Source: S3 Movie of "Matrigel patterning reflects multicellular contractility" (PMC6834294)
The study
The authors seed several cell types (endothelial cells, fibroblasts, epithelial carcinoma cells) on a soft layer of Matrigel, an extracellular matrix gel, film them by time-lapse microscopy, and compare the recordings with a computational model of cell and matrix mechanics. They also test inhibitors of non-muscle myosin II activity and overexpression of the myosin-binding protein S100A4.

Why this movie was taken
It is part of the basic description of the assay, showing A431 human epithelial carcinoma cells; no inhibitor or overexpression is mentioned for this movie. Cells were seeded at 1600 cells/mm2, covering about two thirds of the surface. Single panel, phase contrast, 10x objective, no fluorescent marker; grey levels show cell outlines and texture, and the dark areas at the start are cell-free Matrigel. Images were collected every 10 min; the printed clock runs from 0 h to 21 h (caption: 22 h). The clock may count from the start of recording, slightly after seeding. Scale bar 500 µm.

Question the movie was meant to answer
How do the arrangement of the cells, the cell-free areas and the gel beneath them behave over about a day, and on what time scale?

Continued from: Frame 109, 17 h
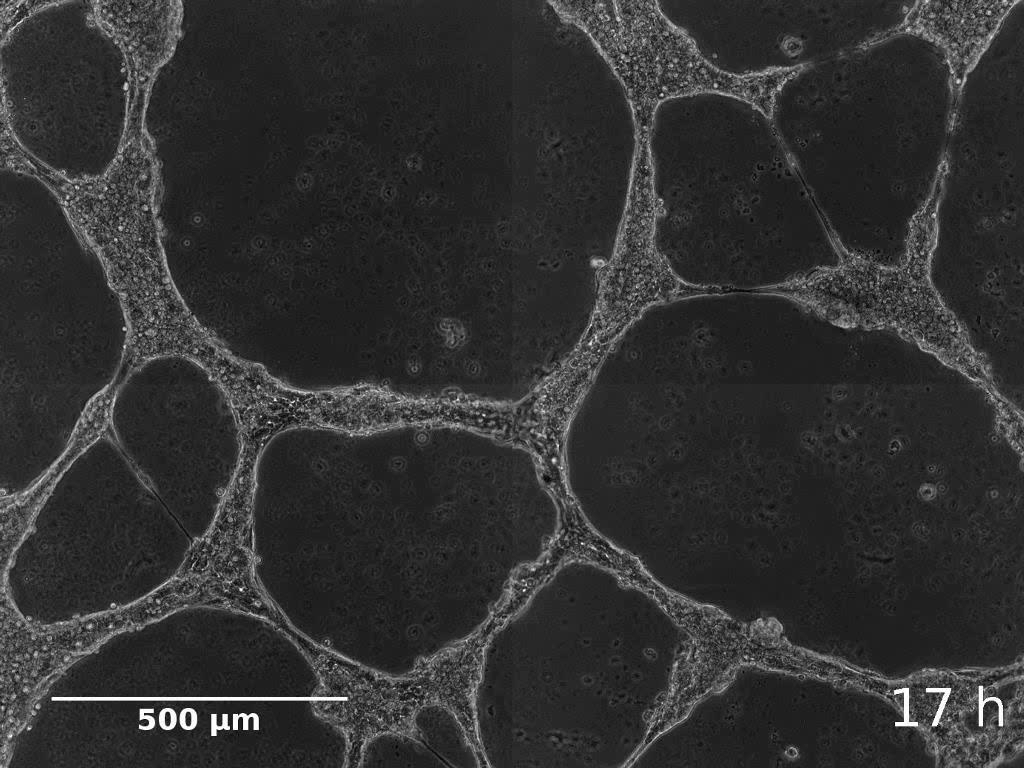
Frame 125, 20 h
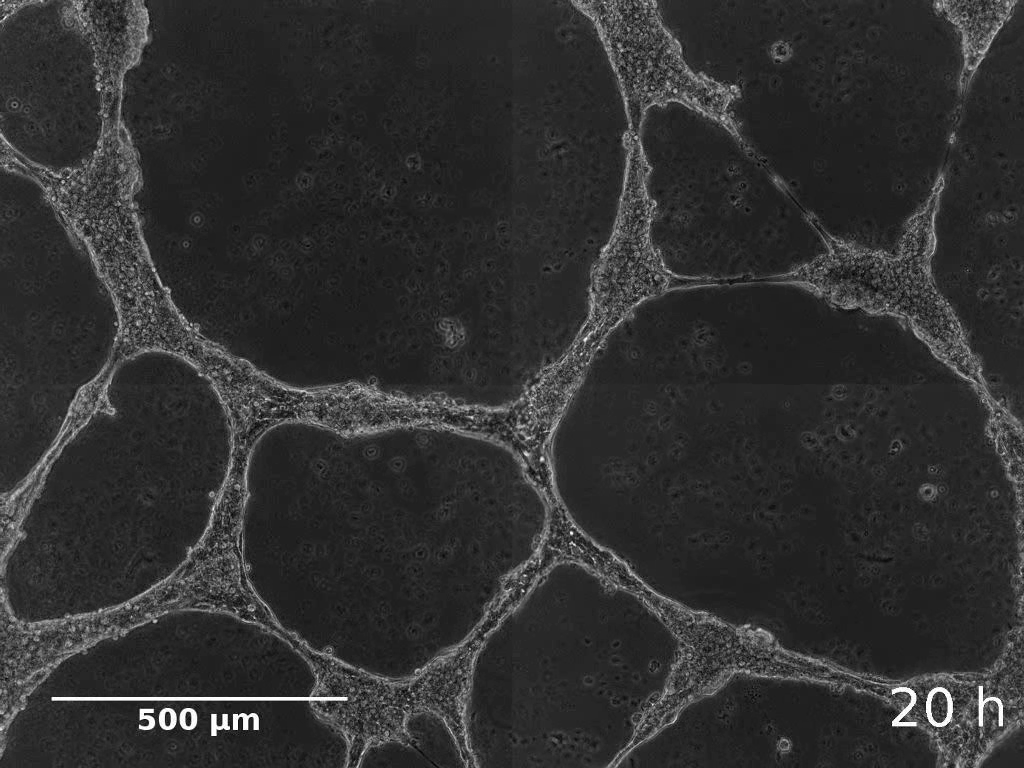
Tension that long-lived bridges had carried is now being released, and neighbouring strands take up the load. Around the middle of the 18 h clock hour the cells part along the upper-right bridge. The cellular spur withdraws only about 100 µm over the next hour and settles as a knob, probably slowed because a faint, beaded, cell-free thread still spans the gap. A small cell body slides off the spur along this thread just before the thread disappears, soon after 20 h. The left bridge, by now half cells and half bare thread, fails at about 20 h. Its free piece swings against the outer strand within about 10 min and shortens to a hook, joining the paired gaps into one about 450 µm long.

The fine bridge below the knob stays straight while its upper end is pulled along, and the right-hand cord thins to a thread, as if it were carrying more load.

The central gap widens to about 855 µm. Its clump stays fixed, and a round cell beside the withdrawing spur shifts only about 20 µm, so recoiling tissue need not carry the nearby gel surface with it. Much of the lower network hardly changes.

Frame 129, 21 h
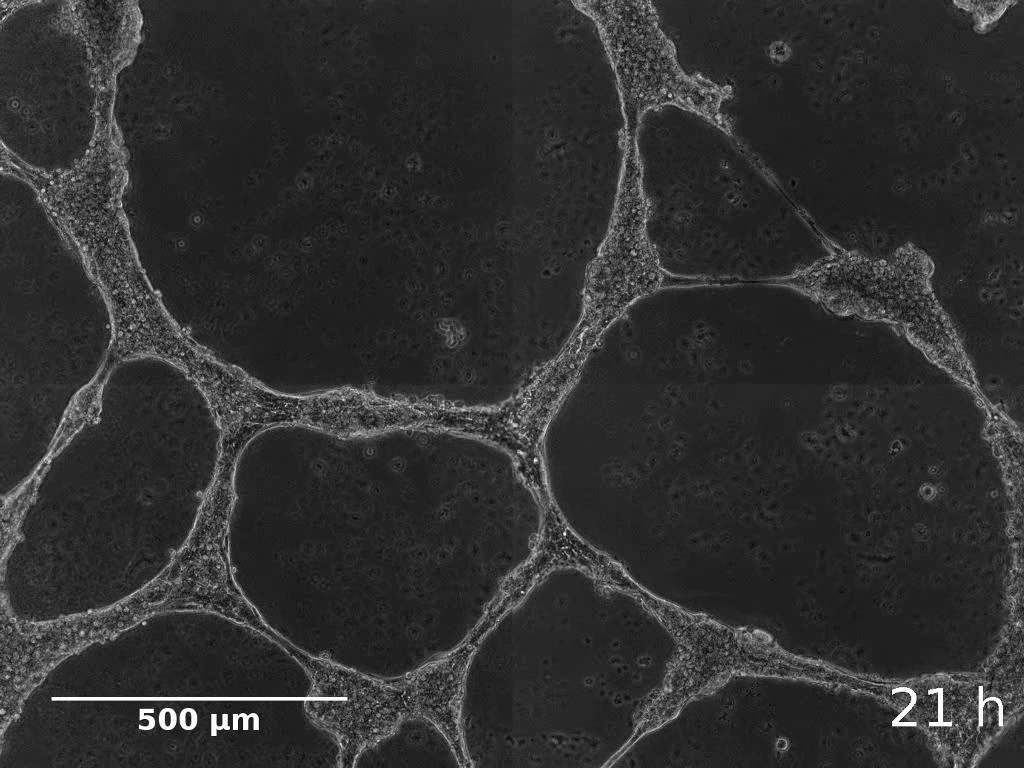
Another overstretched cord fails, and its load shifts across the network. The right-hand thread, already thinned at 20 h, holds at first and then parts within about 10 min. Its lower spur recoils roughly 120 µm into a blunt knob, while the upper remnant withdraws almost out of view. Little follows in the next few minutes, as expected of stored tension released quickly and then damped by tissue and gel. This supports the earlier guess that the thinning cord was under heavy load.

At about the same time, the strands on the far left shift some 10–20 µm outward. The fixed clump and other bodies in the central gap stay put, ruling out stage drift and suggesting a long-range rebalancing of tension. It also shows that strands can move without carrying everything visible in the gaps.

The diagonal and horizontal bridges beside the knob stay straight and intact. The left hook flattens against its strand, and a small spur at the lower junction is lost, leaving a smooth arch.

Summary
A431 cells appear to remodel this layer by pulling together: actomyosin tension, probably passed through cell contacts and the gel, gathers cells and matrix into fewer, thicker cords. At 0 h compact cells form a perforated layer. By 2 h its ragged openings have become rounded gaps with smooth, arched borders, too soon for proliferation to explain. From 4 to 6 h broken bridges retract, small gaps inside thick strands narrow or close, and rounded single cells travel toward gap edges, as if carried on moving matrix. The central gap reaches about 700 µm at 6 h and 730 µm at 9 h, hardly changes until its upper strand fails at 15 h (770 µm), then widens to about 825 µm at 17 h and 855 µm at 20 h. Later change is episodic: bridges thin for hours, then snap within about 10 min, near 12, 15, 16, 20 and 21 h. Neighbouring strands then shift, suggesting load redistribution. At 21 h a few smooth cords with dense junctions enclose large, merged gaps.

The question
The movie answers clearly for cells and gaps, and partly for the gel. The 0, 2 and 6 h frames show the layer becoming a coarse network within hours; 9 to 21 h show slower coarsening, with large gaps growing and merging as small ones vanish. The gel surface seems to move with the cells: specks on bare gel drift outward in the first hour, and between 6 and 9 h cell-free specks slide about 80 µm toward a strand alongside a round cell. Crawling cannot explain specks, though loose debris is not excluded. A clump in the central gap, fixed from about 3 to 21 h, shows that not everything beneath or between strands moves. Myosin dependence is not tested here. In a companion recording that uses this culture as its control, gaps stay smaller with blebbistatin or Y27632, which supports it, although starting cover there was not closely matched. In other epithelial cells on Matrigel, Rho-kinase inhibition halted bead movement toward the cells (PMC4571640).

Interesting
1. The gap floor seems to have two layers. From 6 to 9 h specks and a round cell glide toward the strand while the clump and fine marks nearby stay fixed. A thin mobile surface may slide over deeper, anchored gel. Confidence: high for the different motions, moderate for depth as the cause. Test: beads at several depths with confocal stacks of labelled laminin.

2. Nearly cell-free threads carry load. At 15 and 16 h strand ends more than 100 µm apart, with little or nothing visible between them, recoil together within 10 min. The threads could be aligned matrix cables or thin cell processes. Confidence: fairly high that they bear tension, low on composition. Test: stain laminin, collagen IV, actin and E-cadherin; cut threads by laser and measure recoil with and without blebbistatin.

3. Cell cover falls from about two thirds to perhaps a quarter, while outlines in strands blur. Cells probably stack into multilayered tissue, although loss or movement out of view could contribute. Confidence: moderate. Test: nuclear label, whole-well counts and confocal thickness.

